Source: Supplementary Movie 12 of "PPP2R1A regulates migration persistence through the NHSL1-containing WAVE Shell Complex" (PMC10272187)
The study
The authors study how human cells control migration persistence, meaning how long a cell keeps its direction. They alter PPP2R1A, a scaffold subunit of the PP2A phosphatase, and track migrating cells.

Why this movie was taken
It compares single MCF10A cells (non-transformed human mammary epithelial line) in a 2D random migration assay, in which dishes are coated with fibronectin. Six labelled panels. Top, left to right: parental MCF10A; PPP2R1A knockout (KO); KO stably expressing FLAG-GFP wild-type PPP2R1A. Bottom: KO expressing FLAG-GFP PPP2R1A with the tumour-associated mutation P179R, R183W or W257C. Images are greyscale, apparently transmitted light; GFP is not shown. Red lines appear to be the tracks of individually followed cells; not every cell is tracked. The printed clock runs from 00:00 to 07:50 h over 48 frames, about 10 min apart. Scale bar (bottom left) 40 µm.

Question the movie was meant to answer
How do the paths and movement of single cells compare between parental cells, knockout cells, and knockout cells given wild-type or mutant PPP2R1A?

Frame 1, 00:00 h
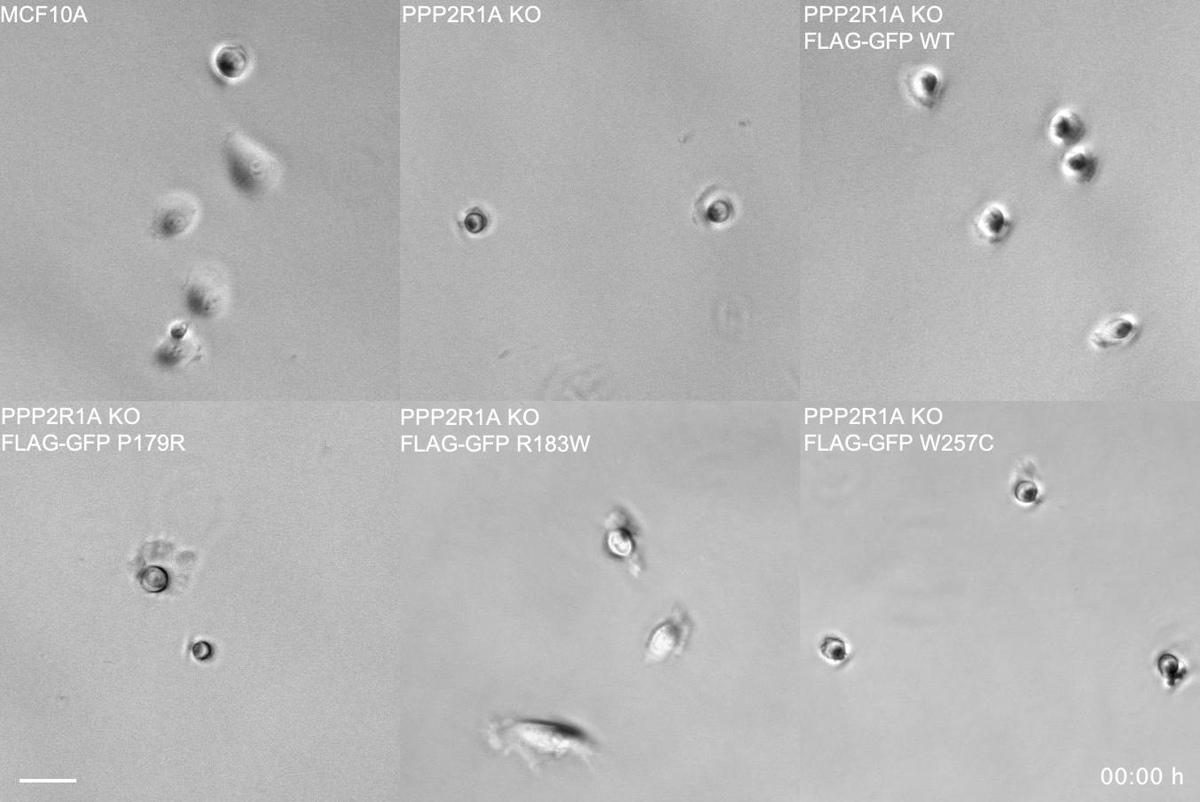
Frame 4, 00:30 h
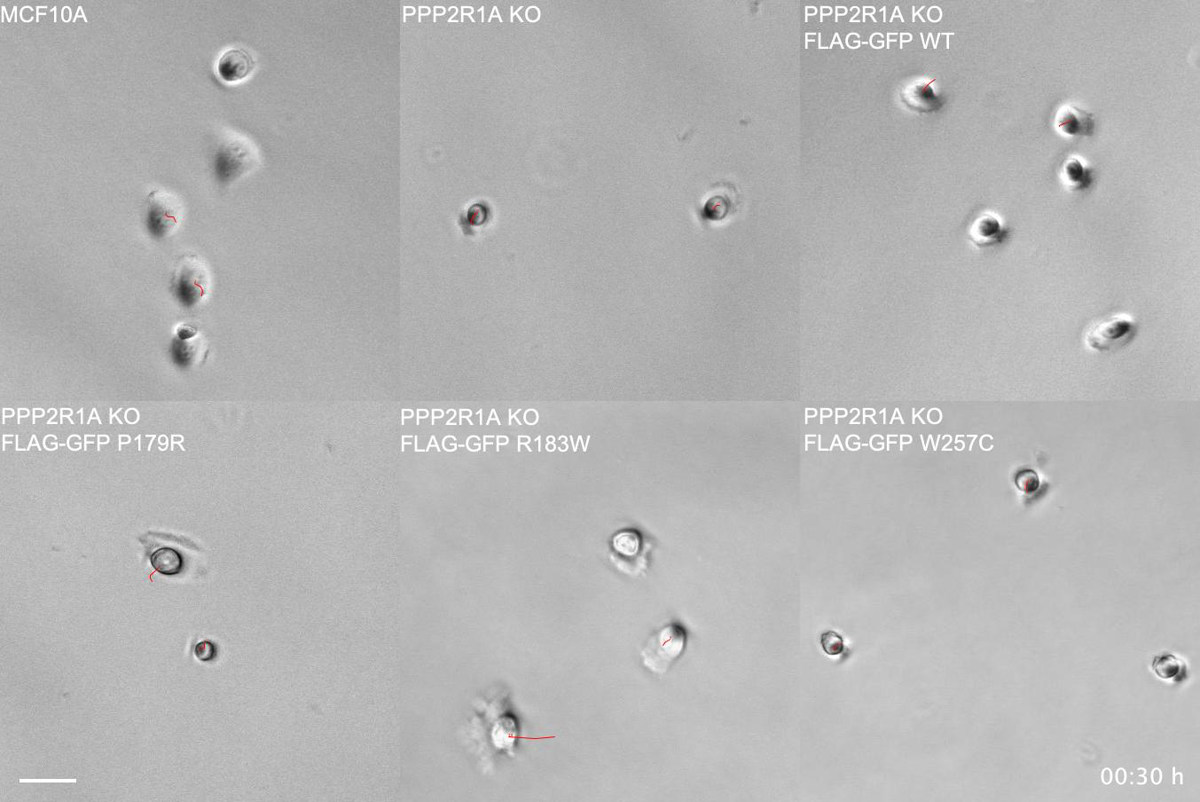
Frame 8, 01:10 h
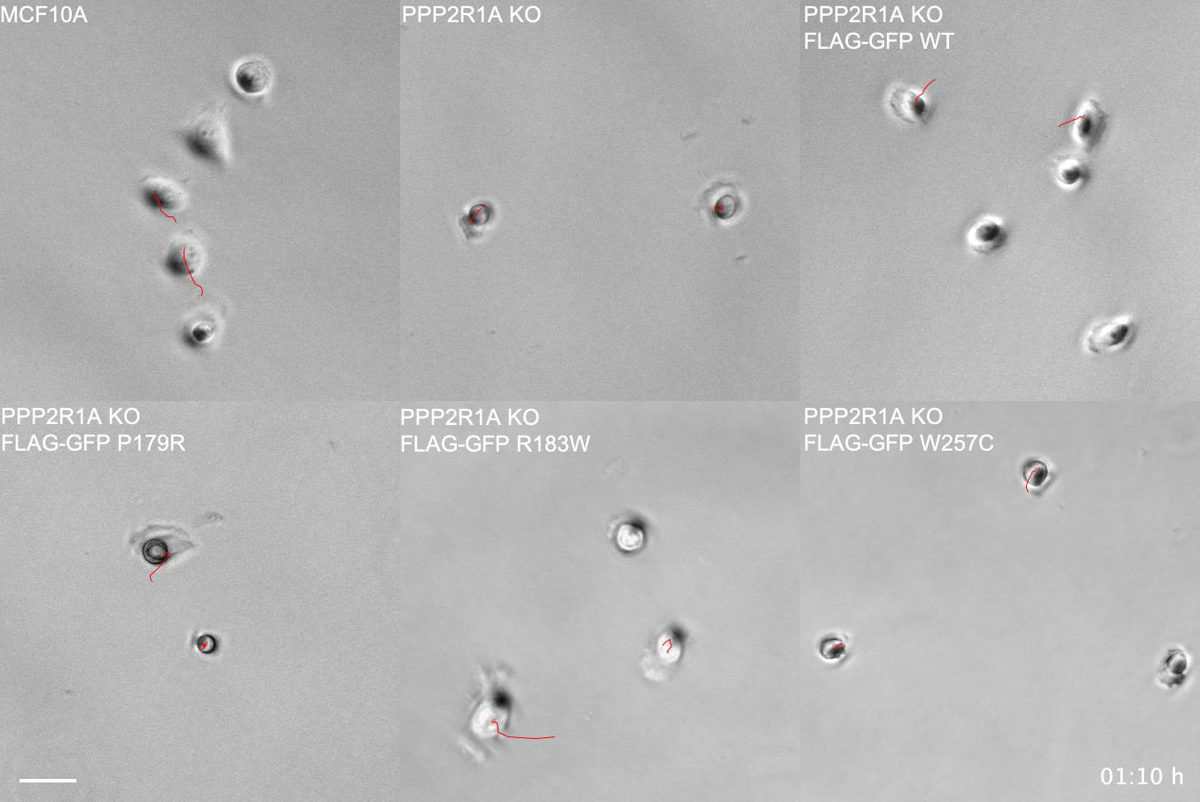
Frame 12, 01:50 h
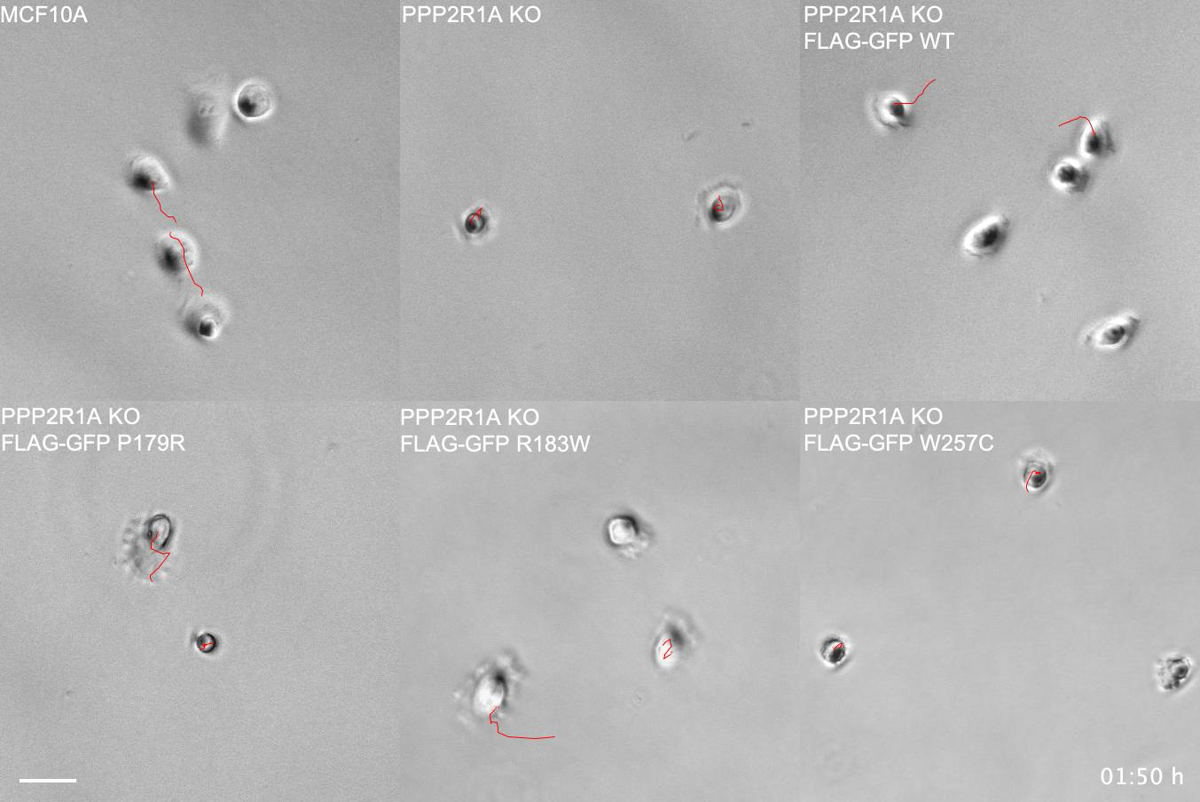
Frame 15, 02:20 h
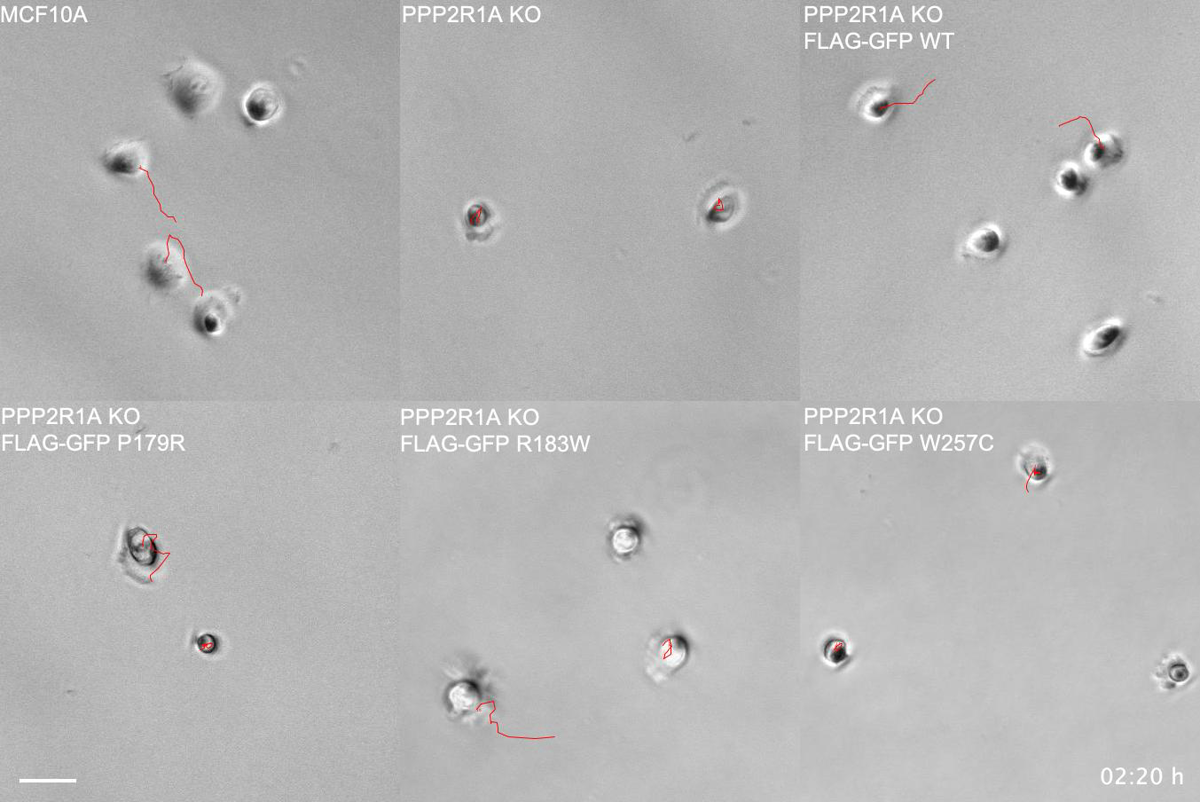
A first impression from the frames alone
Two unjoined parental cells circle each other through about one full turn. Seen: the neighbour starts below and slightly to one side of the tracked cell, lies beside it by about 03:00, above it at 04:20, on its other side by 05:00-05:20, and below it again at 06:00. By eye, the line joining the cells keeps rotating in one sense for about six hours, while the cells mostly stay some 40-50 µm apart and touch only briefly. Known: confined epithelial pairs in lasting contact can rotate together. Inference: here brief contact repulsion, combined with something that keeps the cells near each other (matrix deformation, secreted cues or deposited matrix), may give a loose orbit. It would explain several turns that look like lost persistence, and would mean these are not independent single-cell paths.

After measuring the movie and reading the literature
Two "single" breast cells circle each other once
In one film, one pair of normal breast cells that should have been migrating alone turned around each other through a full circle in about six and a half hours while staying close and perhaps touching; this was the only one of ten close pairs to do so.

One of ten close pairs of control or rescued cells completed a full turn, so this is a single event. The tests of cause (contact blocking, conditioned substrate, many pairs against shuffled tracks) cannot be run on these movies.

In the parental MCF10A panel, a tracked cell and an untracked neighbour turn about each other. The neighbour carries a small round body, which fixes its identity through the closest approach. The line joining the two rotates 392 degrees between frames 1 and 41, with 38 of 40 steps in one sense, while the centres stay 34-61 um apart. Each cell moves tangentially at about 4 um per frame, and their shared centre shifts only 19 um although each walks over 229 um. Rotation is fastest, 77-96 degrees per hour, when they are closest, and stops when they part. The turn is real.

Whether they are joined is unresolved. A tight outline merges them in 16 to 27 of 41 frames depending on threshold, although a thin gap is visible in many frames.

Chance is unlikely but not excluded. Re-used displacements give a full turn in 0.03-0.42% of simulated pairs. In the least favourable count, 3 of 166 runs that stayed close did so, which becomes about 18% after allowing for ten pairs. Six of the other nine close pairs turned 77-100 degrees and three turned 4-38 degrees, but none stayed close as long. A PPP2R1A-knockdown pair in Movie 9 stayed close for its whole six hours and turned only 16 degrees.

The best explanation, inferred, is a short-lived rotating doublet. Freely migrating MDA-MB-231 pairs are known to rotate by swapping position, with a mean period near five hours. What is left as new is one non-transformed pair with looser spacing and a single turn. A rival is trail following: from frame 23 one cell runs within about 10 um of where its partner was 100-130 minutes before, and the partner was within about a cell radius of the first cell's path by frames 11-19. Any shared orbit forces such overlap, so this cannot decide. The first reader's repulsion plus retaining cue is untested.

The source text, Methods and review-file passages I read do not report it, and Fig. 9b re-centres every track, which hides pair motion. The Supplementary Information PDF was not opened. The practical point is modest: the lower parental track shown in Movie 12 may not be an independent single-cell path. Whether it is among the 19 plotted tracks is unknown, and no effect on the paper's persistence comparison was tested.

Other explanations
1. Mutual trail following, about 20%. For: visible deposits behind cells; from frame 23 the tracked cell is within 1-10 um of positions its neighbour held 10-13 frames earlier; from frame 31 the neighbour is within 1-15 um of the tracked cell's earlier path; and it was already within 13-20 um (about a cell radius) of that path in frames 11-19, so an early trail cue cannot be excluded. Against: two cells on one small orbit must re-use each other's path, so overlap does not show cause; the neighbour's lag varies widely (10-30 frames); the tracked cell was over 39 um from the neighbour's trail until frame 17. Not tested.
2. Chance meeting of curved tracks, about 15%. For: one pair chosen after the fact; up to 18% after correction on the least favourable null; the upper tracked cell also turned its heading 214 deg without an orbit, and a Movie 1 control cell loops while apart. Against: 0.03-0.42% per pair in the other nulls; 38/40 steps one way. Caveats: the other-cell pool includes slower WT-rescue cells, which makes that null easier to beat; the own-displacement null contains the orbit, which makes it harder.
3. Contact repulsion plus an unnamed retaining cue (first reader), under 5%: no bounce measured, mean radial velocity near zero, cue untested.
4. Drift, identity swap or tracking error: excluded for this pair. Other pairs in the field turn -92 to +94 deg with mixed sign or less than -121 deg for the top pair; the round body marks identity.

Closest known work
Nearest: PMC8491951 (opened). Unconfined MDA-MB-231 doublets on 2D substrate 'almost invariably' rotate by position swapping; 57 doublets, period 305 +/- 371 min, reproduced by self-propulsion plus adhesion. Same: breast line, free 2D pair, similar period, non-rigid. Left as new: one MCF10A pair (non-transformed), looser spacing with contact unresolved, one turn, then parting.
PMC8257581 (opened): MDCK, Caco2 and RPE1 cells are guided by their own or others' footprints; no orbiting pair in the passages read.
PMC9091308 (opened): MCF10CA cells follow vesicle and hyaluronan trails; normal cells migrate in a less coordinated way.
PMC9943890 (opened by keyword): rotation of free T84 colonies; no match for pairs.
Abstract only: PMC5161303 (colliding cells can walk past one another), PMC6396918 (keratocyte pairs turn before touching on compliant gels), PMC10259515 (hair-cell pairs rotate <=180 deg in vivo).

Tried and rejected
Drift and identity swap: rejected. Full-turn repeat: 0 of 9 other close control or rescue pairs. Gap measurement as proof of non-contact: threshold-dependent. Trail overlap as proof of trail following: forced by any orbit. My first wording that the turn began before either cell was near the other's trail: withdrawn, the neighbour was within 13-20 um in frames 11-19. Shared handedness: close pairs turn in both senses. Tracking failed for the Movie 9 control pair and the first WT cell; neither is used.

